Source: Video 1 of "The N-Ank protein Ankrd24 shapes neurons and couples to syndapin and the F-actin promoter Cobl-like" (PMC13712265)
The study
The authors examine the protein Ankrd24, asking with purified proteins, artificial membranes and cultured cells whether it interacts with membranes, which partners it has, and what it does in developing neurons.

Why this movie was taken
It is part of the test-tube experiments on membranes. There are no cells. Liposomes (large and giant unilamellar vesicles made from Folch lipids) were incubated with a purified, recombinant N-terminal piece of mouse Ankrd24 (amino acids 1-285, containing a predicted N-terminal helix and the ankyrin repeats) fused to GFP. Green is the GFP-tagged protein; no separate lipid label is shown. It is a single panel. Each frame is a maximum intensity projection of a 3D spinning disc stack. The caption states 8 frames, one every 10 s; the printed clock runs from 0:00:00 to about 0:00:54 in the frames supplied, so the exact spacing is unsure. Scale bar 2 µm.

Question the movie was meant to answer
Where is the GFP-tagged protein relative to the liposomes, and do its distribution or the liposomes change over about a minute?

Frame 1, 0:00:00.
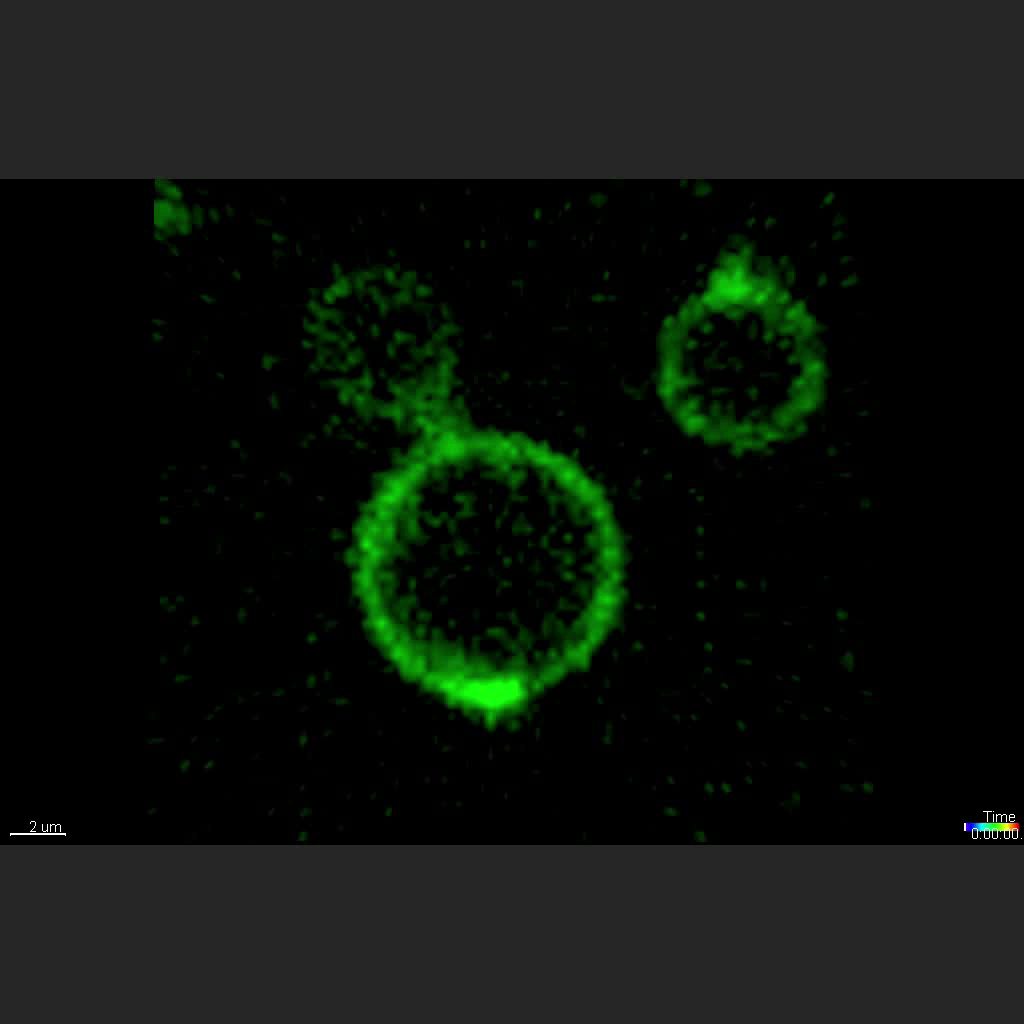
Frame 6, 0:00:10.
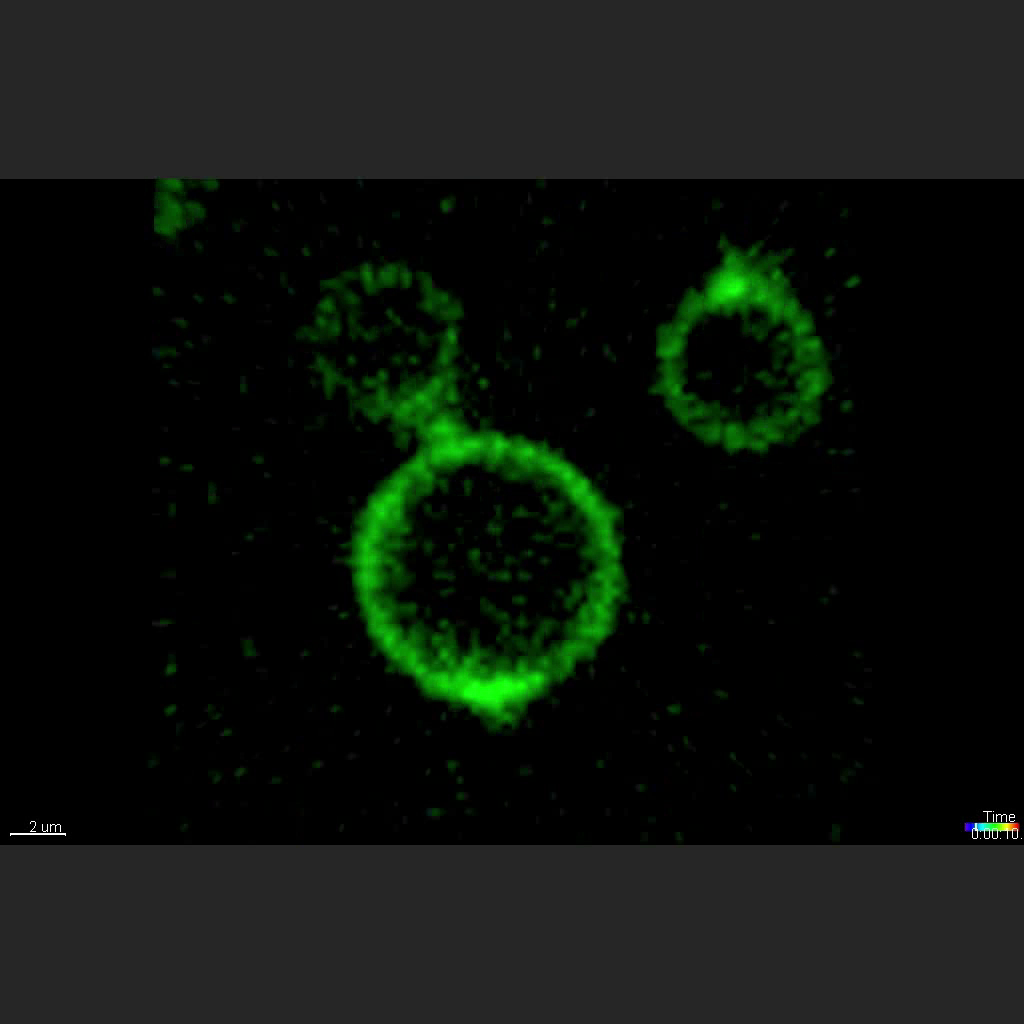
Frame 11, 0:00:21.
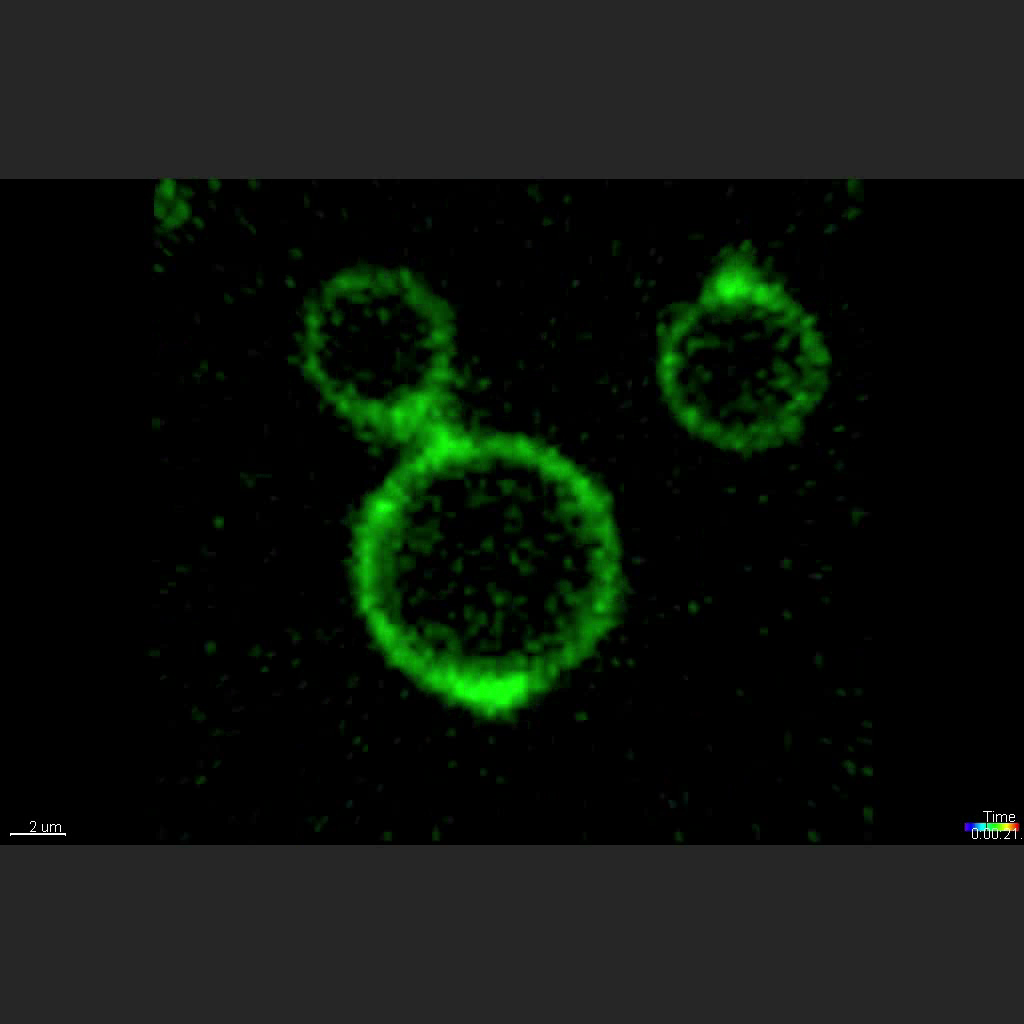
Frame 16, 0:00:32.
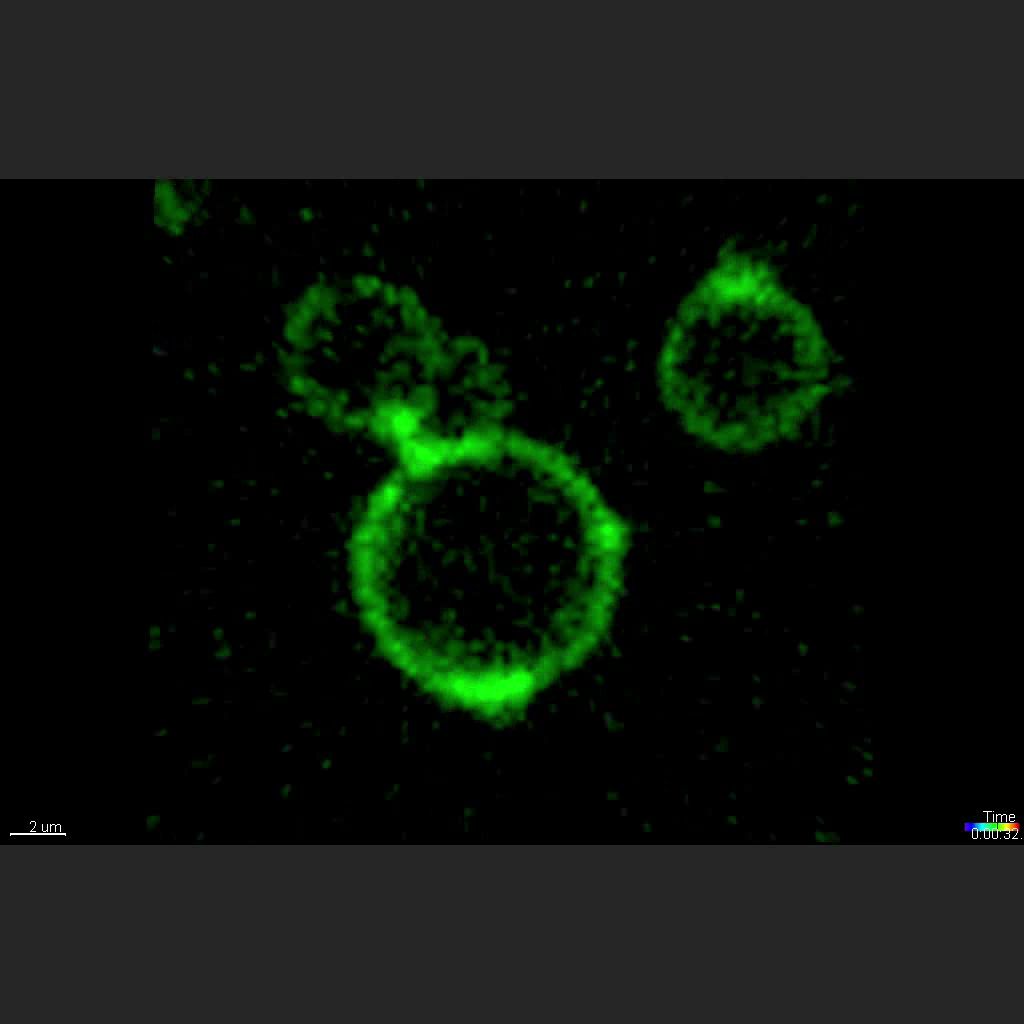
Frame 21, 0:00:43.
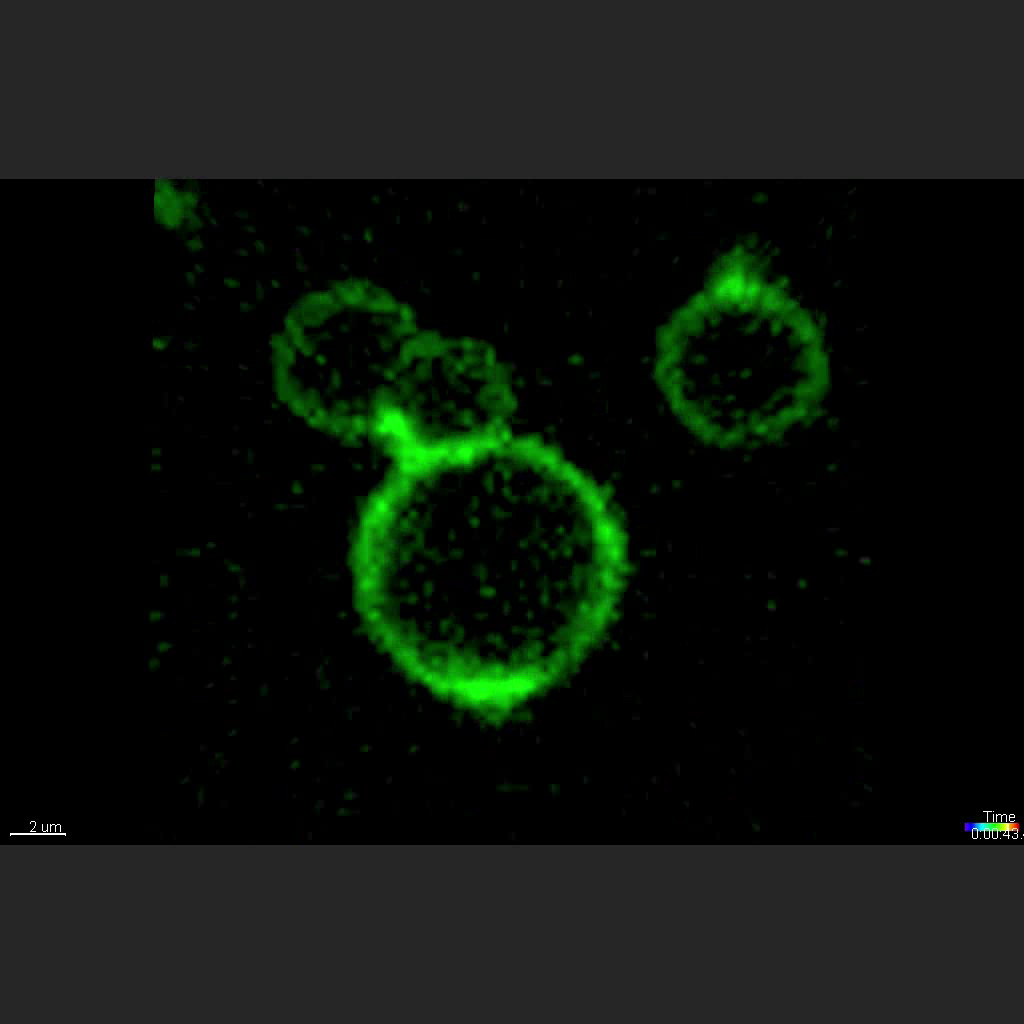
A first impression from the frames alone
Ankrd24 1-285 concentrates in a persistent junction that condenses from a diffuse web into a stalk with a knob. Seen: a weak, broad GFP-positive bridge at 0 s strengthens by 21 s, becomes two dense foci at 32 s, and ends as a bright band with a terminal knob at 54 s. The notes measured little change in total signal during the 21-32 s step. Two coated membranes side by side do not explain it, because the fourth compartment's contact with the large vesicle is only about 1.4 times bare rim. Known: related N-Ank proteins can insert a helix into membrane and favour curvature. Inference: the protein, or the membrane carrying it, gathers into a neck, tubule or protein-linked tether. A piece lacking the coiled coils would then be clustering by another route, or following extra local membrane.

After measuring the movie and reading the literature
Bright bridge between two vesicles, no proven protein gathering
In the one vesicle pair filmed, a protein-coated bridge about 2 µm long is present in all six images and becomes narrower, but it brightens in one step together with the vesicle it holds, so protein gathering there over time is not shown, and the paper already marks such bright spots.

The decisive tests cannot be run: this movie has no lipid channel and no separate depth slices, and no second liposome movie exists. Everything below concerns one junction in one movie.

The first reader proposed that an Ankrd24 fragment gathers at a junction between a large vesicle and a smaller third one, condensing from a web into a stalk with a knob.

The bridge is real. It is present in all six distinct images. The rims it joins lie about 2 µm apart in projection, and the junction holds 1.6 to 2.2 times the signal of summed rims. It is not simply two coated membranes side by side; the reader was right about that.

Gathering over time is not shown. Junction signal rises 1.58-fold from the first two images to the last four, but the far side of the third vesicle rises 1.63-fold. Across 300 choices of region their ratio changes 0.98-fold, range 0.87 to 1.11. The large vesicle does not brighten. The simplest reading is that the third vesicle and its bridge came to rest in, or moved into, the imaged slab; the vesicle's rim also sharpens. That cause is inferred. Increased coating of the whole third vesicle would look similar.

Several results limit this reading. The joint rise is a single step between 10 and 21 s, and the last four images show no further tracking. From 0 to 10 s the junction alone rises 15%. Saturation from 32 s can hide part of a late gain. Blurring late images reproduces the early breadth but not the early dimness.

The narrowing is partly supported. Half of the signal occupies 2.7 µm² at 21 s and 1.9 to 2.2 µm² later, while two of two other bright spots stay constant. Yet the ranges for 0 and 10 s touch the 32 s range, two lobes already exist at 0 s, and the junction moves about 1 µm as the fourth compartment appears. Tilt, movement and true compaction cannot be separated.

A new clustering route is not needed by these data and not tested by them. The fragment stayed a single band under cross-linking in lysate, and immunogold was about five times denser on small liposomes. A reviewer raised extra membrane and the lack of self-association; the authors replied that light microscopy cannot resolve this.

The Fig. 3 A legend already marks accumulations at a newly appearing liposome in these images; the figure itself was unavailable. Among papers opened, the source paper is nearest. What remains beyond it is the narrowing of one bridge, which may be optical.

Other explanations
1) Real compaction without net gain at 21-32 s, as the fourth compartment comes against it (25%). FOR: area falls 2.7 to 2.2 µm² with total unchanged; 2 of 2 control spots constant. AGAINST: one step, one junction, simultaneous movement and possible tilt; earlier ranges touch 32 s.
2) Protein recruited to the junction over time (12%). FOR: immunogold is about 5 times denser on small liposomes, 139 vs 27/µm²; 15% rise at 0-10 s not matched by the far rim; saturation can hide late gain. AGAINST: no net rise in the ratio. It could also be that protein binding to the whole third vesicle rises; coating and focus cannot be separated here.
3) A separate small liposome or debris over the contact, seen by projection (6%). FOR: only a projection is available. AGAINST: the bridge keeps contact through the move.
4) Plain overlap of two coated membranes (under 2%). AGAINST: 2 µm gap and 1.6-2.2 fold excess.

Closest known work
Nearest: PMC13712265 (opened in part): same movie, accumulations marked; left over is only the time course and narrowing of one bridge. PMC3465558 (opened): epsin ENTH helix insertion breaks liposomes into vesicles; different protein, no bridge followed. PMC8859912 (opened): full-length ANKRD24 binds membrane, self-associates through coiled coils, concentrates at stereocilia insertion points; no liposomes junction studied in the passages read. PMC13329846 (opened): tagged protein watched at vesicle tethering sites with engineered tethers. PMC9750143 (abstract only): ATG12-ATG5-ATG16L1 up to 100-fold enriched on nanotubes. Wolf 2019, the original N-Ank paper, was not found.

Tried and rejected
Corridor sums in a check were unbounded at the foot and are discarded; a check replaces them. Scale-bar crop in a check failed. The fourth-vesicle fit at 43 s is poor, so that residual is not used. The early third-vesicle fits are uncertain because the rim is faint; a check shifts centres and regions at random to cover this. The six-image correlation is not used as independent evidence, since it reflects one step. Pure blur does not fully reproduce the early images.

